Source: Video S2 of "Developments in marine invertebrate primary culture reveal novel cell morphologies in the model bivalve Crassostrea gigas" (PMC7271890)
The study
The authors dissect tissues from adult Pacific oysters (Crassostrea gigas), decontaminate them as large explants without enzymatic dissociation, place them in culture plastic with a medium of Leibovitz's L15 and artificial seawater, and examine the cells that come out.

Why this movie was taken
Still images and cell adherence alone say little about the state of cultured cells, so the authors filmed a heart culture 1 day after it was set up. Transmitted-light imaging on an inverted microscope in a gassed chamber (28 °C, 5% CO2); single grey panel, no fluorescent marker or stain, no experimental treatment described. The caption names fibroblast-like cells and hemocytes in the field; it does not identify the dark masses. The clock at top left starts at a negative value and runs from -07:14.991 to 02:45.022, apparently min:s, so 121 frames about 5 s apart over 10 min; units are not printed. The caption gives the red scale bar as 900 µm, but its label is hard to read and the value looks too large for single cells, so do not rely on it for sizes.

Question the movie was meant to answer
What, if anything, do the different cells in a one-day-old oyster heart culture do over time?

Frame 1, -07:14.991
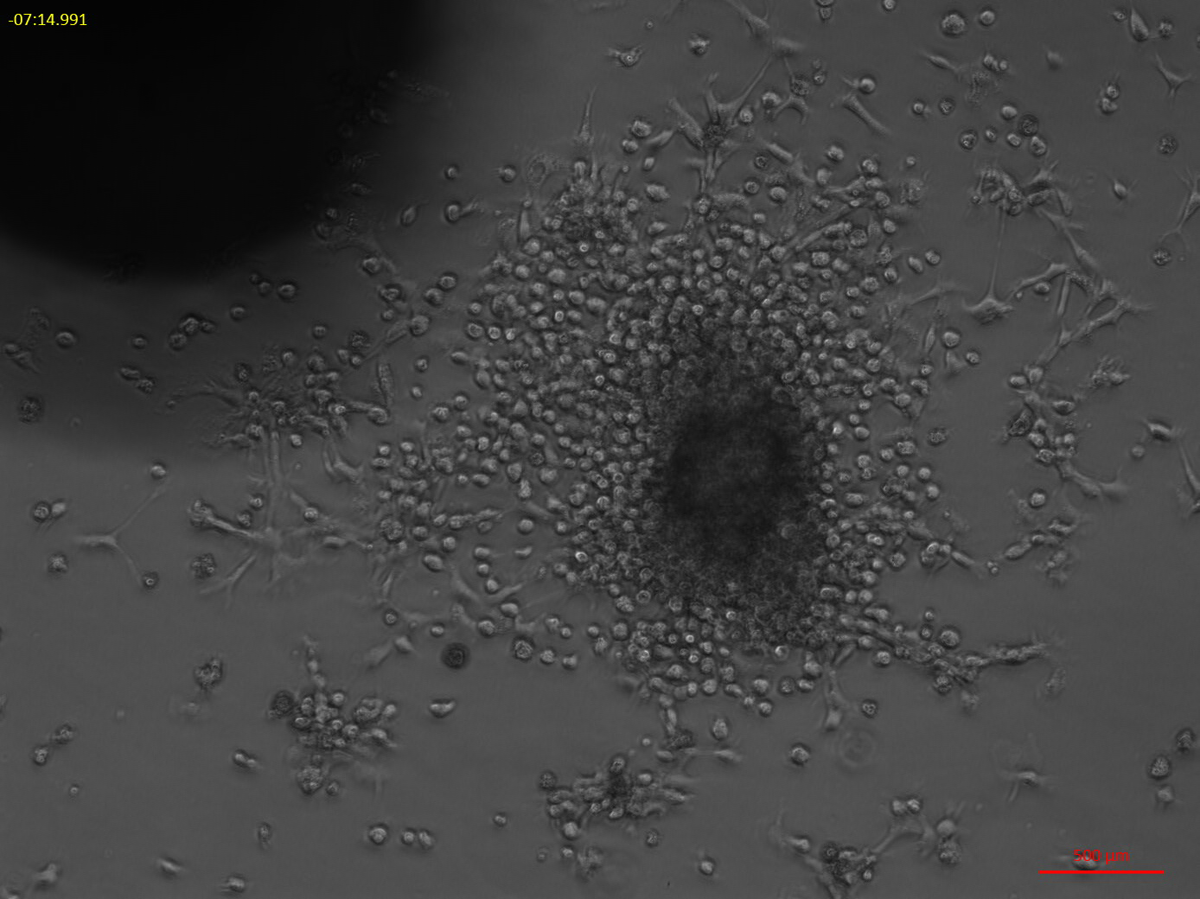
This culture holds cells that have left an adult oyster heart, a thin-walled, muscular pump in an open circulation. Its myocytes contract rhythmically without needing nerve input, and hemolymph flows through its spongy wall, so a heart explant sheds hemocytes along with muscle and connective-tissue cells. Hemocytes are the oyster's mobile immune cells; in other bivalve preparations they adhere, crawl, phagocytose and clump readily once outside the body. The movie asks which of these cells are still active after one day: whether they crawl, change shape, aggregate or contract.

At this point the culture is attached and organised. Many rounded cells, probably mostly hemocytes, crowd around a mass thick enough to block light, which could be a hemocyte aggregate or a tissue fragment. The larger, blurred mass beside it probably is an explant lying above the focal plane. Around the crowd, spindle-shaped and branched fibroblast-like cells have spread on the plastic and extend long processes that appear to join neighbouring cells and small satellite clusters. Such spreading implies adhesion and a working cytoskeleton, but shape alone cannot say whether these cells are fibroblasts, myocytes or spread hemocytes. Nor can one frame show whether anything is moving or beating.

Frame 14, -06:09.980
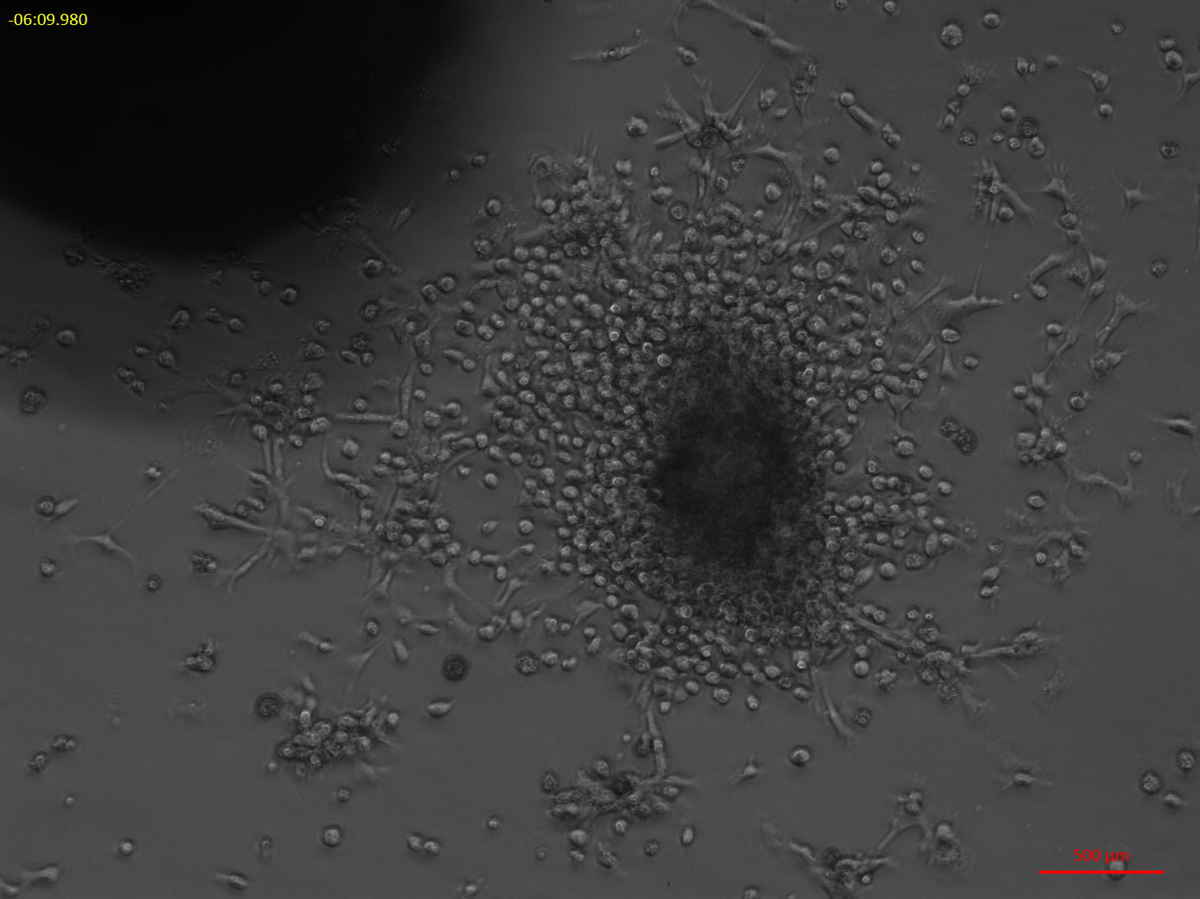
The culture is mobile. Rounded cells, probably hemocytes, jostle inside the crowd, typically shifting less than half a cell diameter over this interval, whereas those outside it crawl farther, the quickest more than two diameters. Crowding probably restrains the inner cells. The fibroblast-like cells remodel their processes. Below the crowd, a process from its edge lengthens into a column that now reaches a satellite cluster. Another cluster, nearer the explant, gains a straight strand to a neighbouring spindle cell, whereas the isolated three-armed cell keeps its arms but draws one away from a rounded neighbour. Such extension and retraction probably reflects actin assembly, myosin pulling and turnover of adhesions. The satellite cluster beside the crowd has drawn together, but the core shows no clear net growth.

The large blurred mass behaves differently. Its edge starts advanced, withdraws to uncover cells beneath it, advances again about 30 s later and withdraws, while attached cells nearby do not shift with it. Intermittent contraction of heart muscle could do this, but so could a loose explant rocking in the medium, and the sampling is too sparse to give a beat rate.

The unprinted clock units make every speed provisional.

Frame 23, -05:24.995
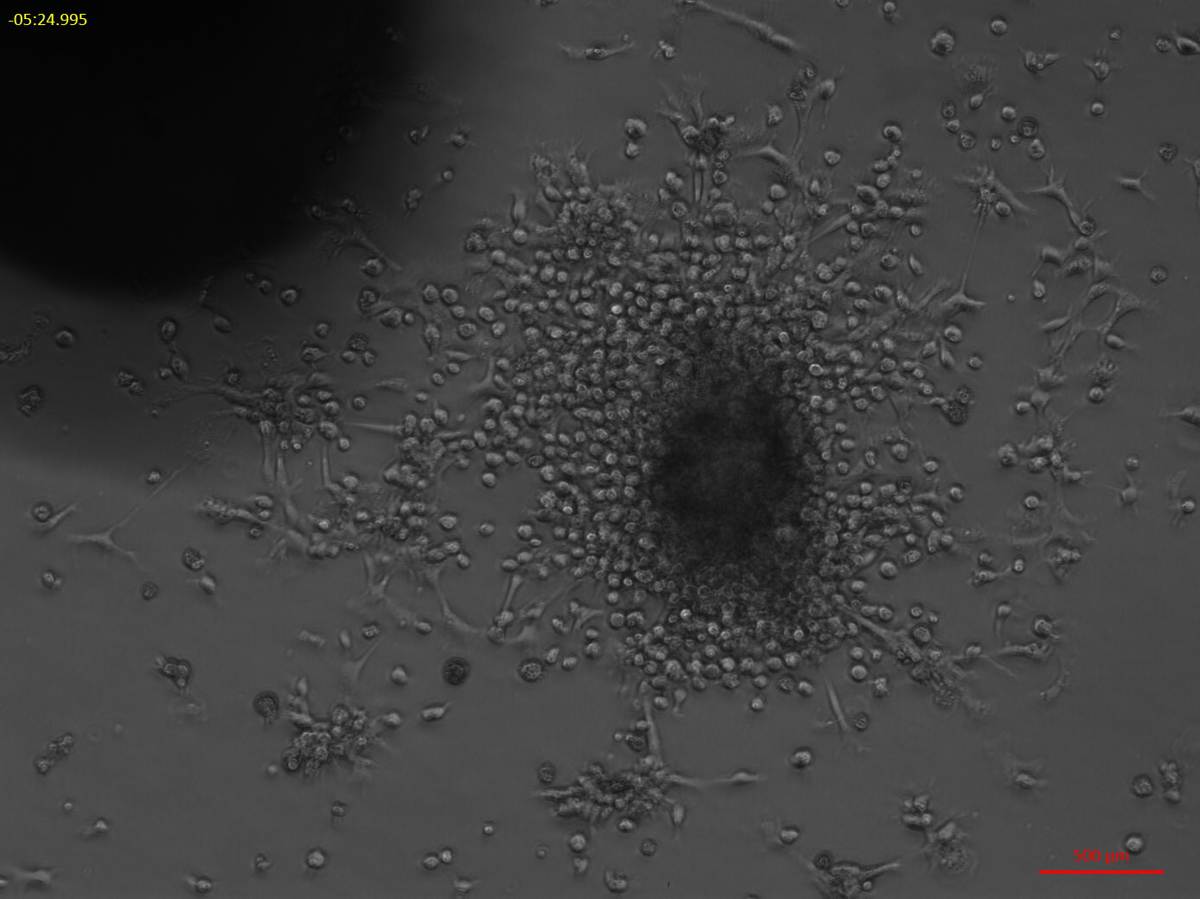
The attached cells keep making and breaking connections, so the network is remodelled rather than simply extended. The satellite cluster below the crowd now reaches a neighbouring spindle cell through a thin process, while its column to the crowd persists. Near the explant, the straight strand has thinned and its spindle partner has lost its elongated form. The star-shaped group above the crowd has pulled in several spikes and lost its long strand to the cell beyond. Local actin-driven protrusion, with detachment and myosin-based retraction elsewhere, probably explains this. Rounded cells in the crowd only jostle, and the dark core shows no clear growth.

The explant creeps only slightly for most of the interval, then shifts abruptly near the end: its lower edge advances over cells while its side facing the crowd withdraws and uncovers others. Attached cells do not jump with it, so the stage did not move. This onset comes about 55 s after the previous one. Opposite edge movements favour swinging, shifting or lopsided contraction over uniform shrinkage. A muscle twitch could drive this, but so could medium flow.

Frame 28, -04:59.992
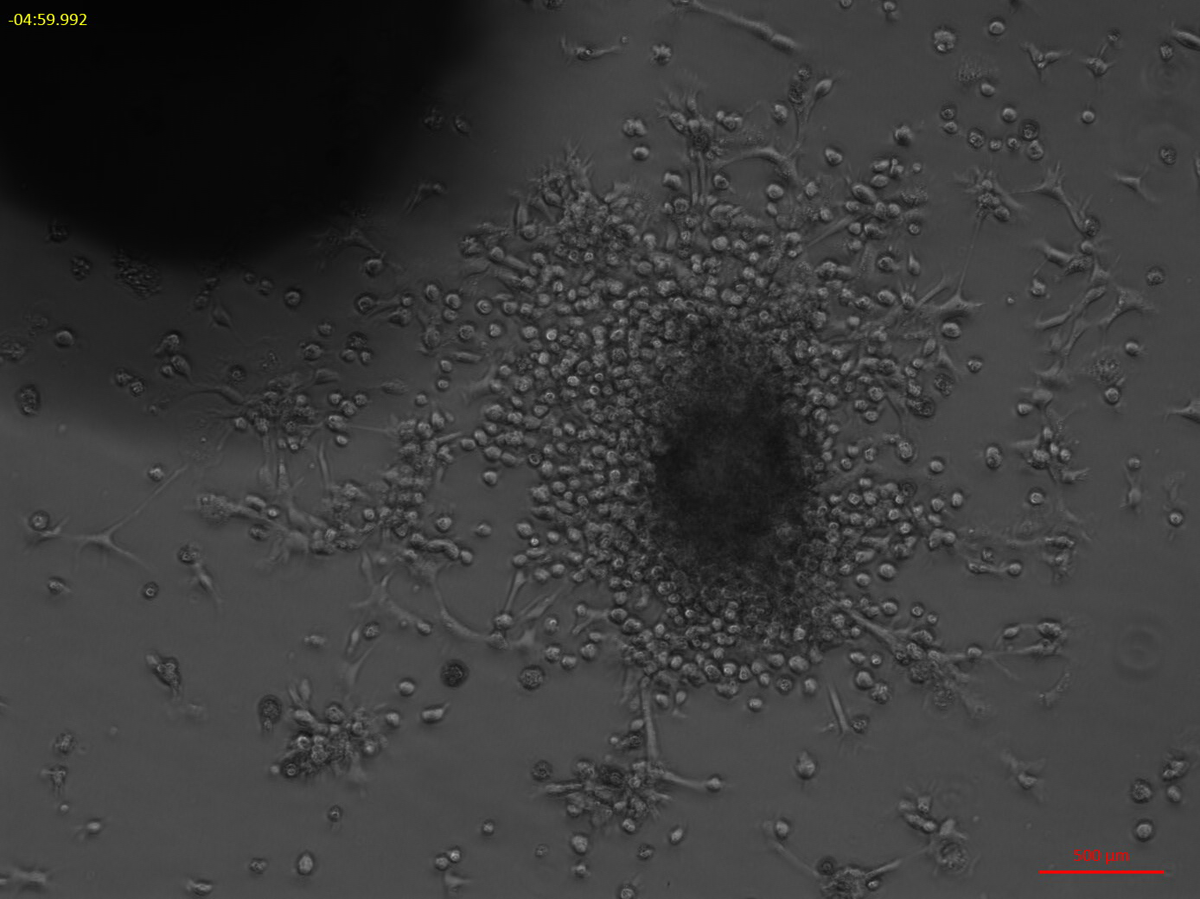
The explant now reverses its last jump. It first dips slightly further over the cells below and draws away from the crowd. For about 15 s its crowd-facing side then partly recovers while its lower edge stays displaced, and finally it jumps back within one frame interval: its lower edge lifts off a granular cell cluster while its crowd-facing side advances, ending about one cell diameter nearer the crowd than its earlier rest. Reversal along nearly the same path favours tilting or lopsided contraction and relaxation over simple one-way drift, but the piece is not returning exactly to its starting place. Myocyte contraction could power this, but a loose piece rocked by medium would look similar.

The attached cells remodel more gradually. Below the crowd, the satellite cluster's spindle partner has rounded up closer to it, still joined by a shortened process, consistent with actomyosin pulling. The three-armed cell again stretches its arms, and one now reaches a cell beside it. Rounded cells keep rearranging slightly, but the dark core shows no clear growth.

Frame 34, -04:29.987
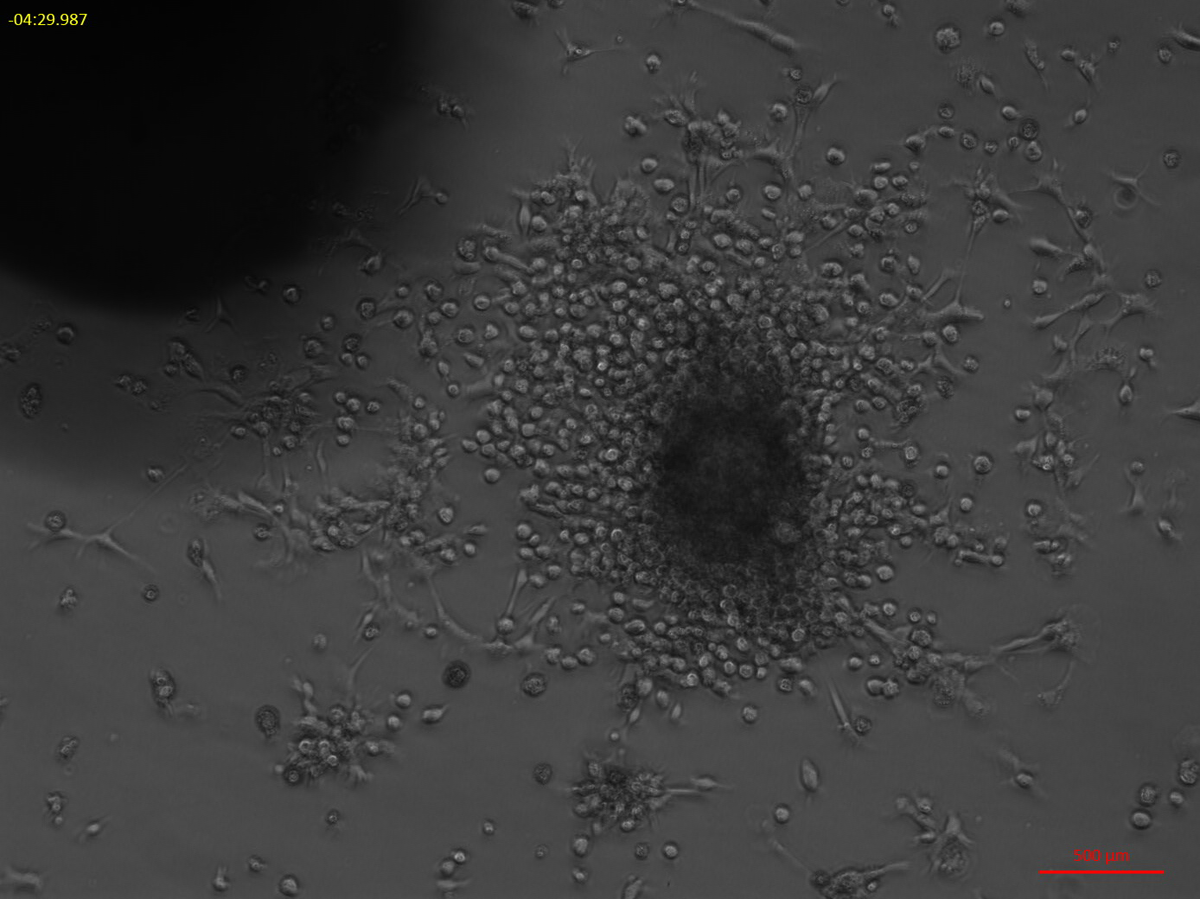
The satellite cluster below the crowd loses its main link. The column's lower end comes free within the first frame step (about 5 s by the clock), then its shaft draws up toward the crowd over the next 10 to 15 s, leaving a compact knot of cells at the crowd's edge and only small bodies in the gap. A sudden release followed by slower shortening suggests that the column was under tension, its adhesion to the cluster failed first, and actomyosin then reeled it in, although slow elastic recoil could look similar. The cluster stays put and draws in its arm opposite the spindle partner, so its own adhesions probably hold it.

The explant makes small dips and partial returns, then swings abruptly in the last frame step, about 55 s after its previous swing began. Its lower edge covers the granular cell cluster again while its crowd-facing side withdraws, repeating the earlier path. The last three large swings have begun at this same spacing. That fits a slow paced twitch, but a tethered piece rocked at intervals by medium would also recur.

The rounded cells keep rearranging around a core that shows no clear growth.

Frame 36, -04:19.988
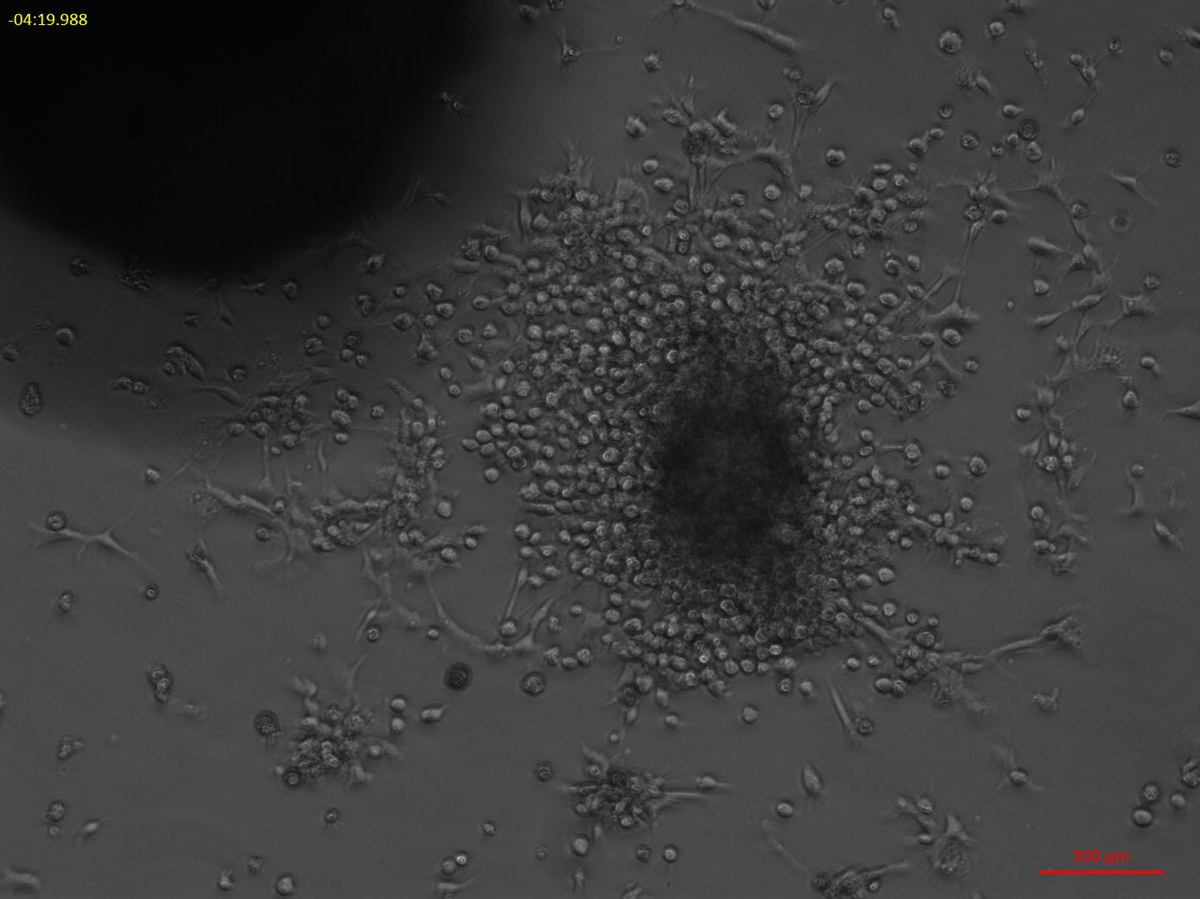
The explant swings back again, reversing the jump that closed the last interval. Its lower edge withdraws and its crowd-facing side advances over nearby cells. This time the return is spread over both frame steps: the granular cell cluster is only partly exposed at first, then more fully uncovered. A gradual return after an abrupt move would fit a muscle twitch followed by slower relaxation, but the same edge earlier lifted off within one step, so fast and slow phases are not tied to one direction. A tethered piece rocked by medium remains possible.

Attached cells beneath it hold their places, so their adhesions are apparently not being dragged by the explant. At the tip of the long arm reaching away from the crowd's lower side, the lower branch appears to lose its thin link, leaving a small separate body, probably through local retraction or detachment. The satellite cluster remains anchored without its former column, and rounded cells make only small rearrangements around the unchanged core.

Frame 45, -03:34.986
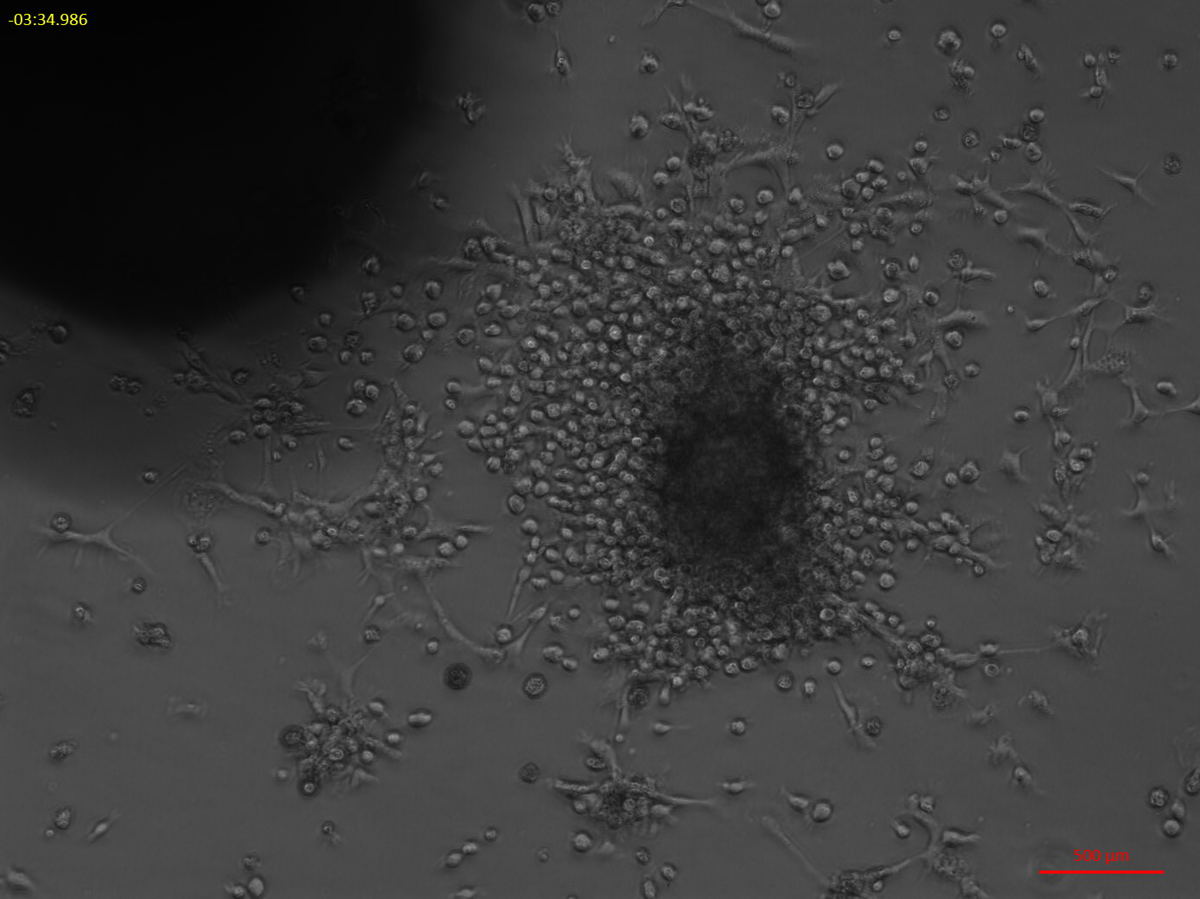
The satellite cluster below the crowd is spreading again after losing its column. It sends out a new arm on one side, lengthens the opposite one toward a spindle cell, and raises a short process toward the crowd, while the knot left at the crowd's edge projects a thin process back. Their link is not clearly restored, but arms growing in several directions show that the cluster kept its capacity to protrude, probably through actin assembly and new adhesions. The long arm on the crowd's lower side does the reverse: its shaft thins to a thread and its fan-shaped tip gathers into a compact group, as expected if adhesions released under actomyosin tension.

The explant stays near its returned position for about 40 s by the clock, wobbling a little, then swings in the last frame step, covering the granular cell cluster and withdrawing from the crowd. This onset again comes about 55 s after the last. Four large swings so far have begun at the same interval, as slow spontaneous pacing of heart muscle would give, although a periodic disturbance could impose the same timing. Rounded cells keep rearranging around a core without clear growth.

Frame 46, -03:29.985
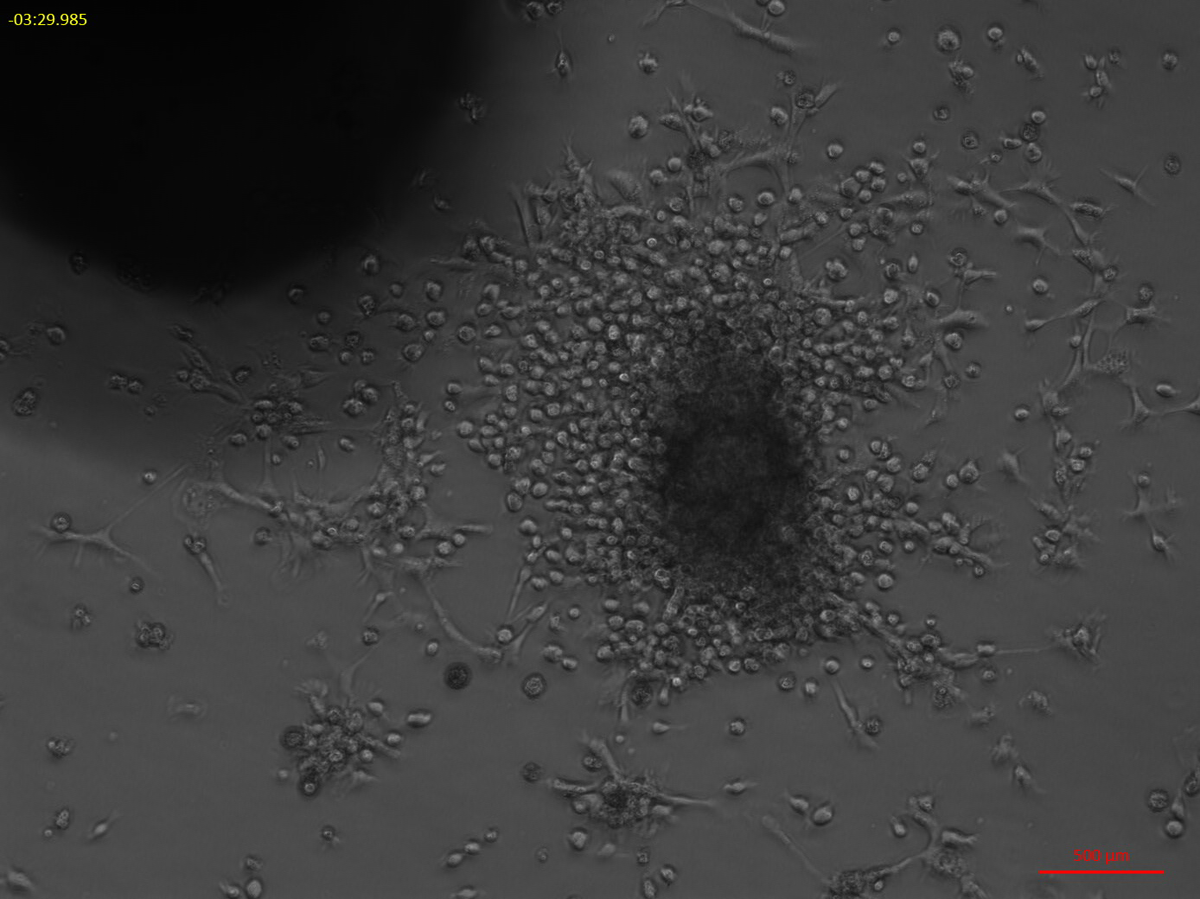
The explant swings straight back, undoing in one frame step (about 5 s by the clock) the excursion that ended the last interval. Its lower edge withdraws and uncovers several rounded cells and a granular patch, while its crowd-facing side advances, so it again tilts or shifts as a unit rather than shrinking evenly. The last two excursions now share a pattern: a swing over the lower cells, a prompt return, and between them a long rest in the returned position. That is what a brief muscle contraction followed by relaxation to a resting posture would look like, and it modestly strengthens the twitch reading. However, an earlier excursion lasted longer, and a tethered piece nudged by medium could also spring back.

The uncovered cells and the three-armed cell nearby stay attached in place, so the explant apparently passes above them without pulling. The crowd, core and satellite cluster barely change over this short step.

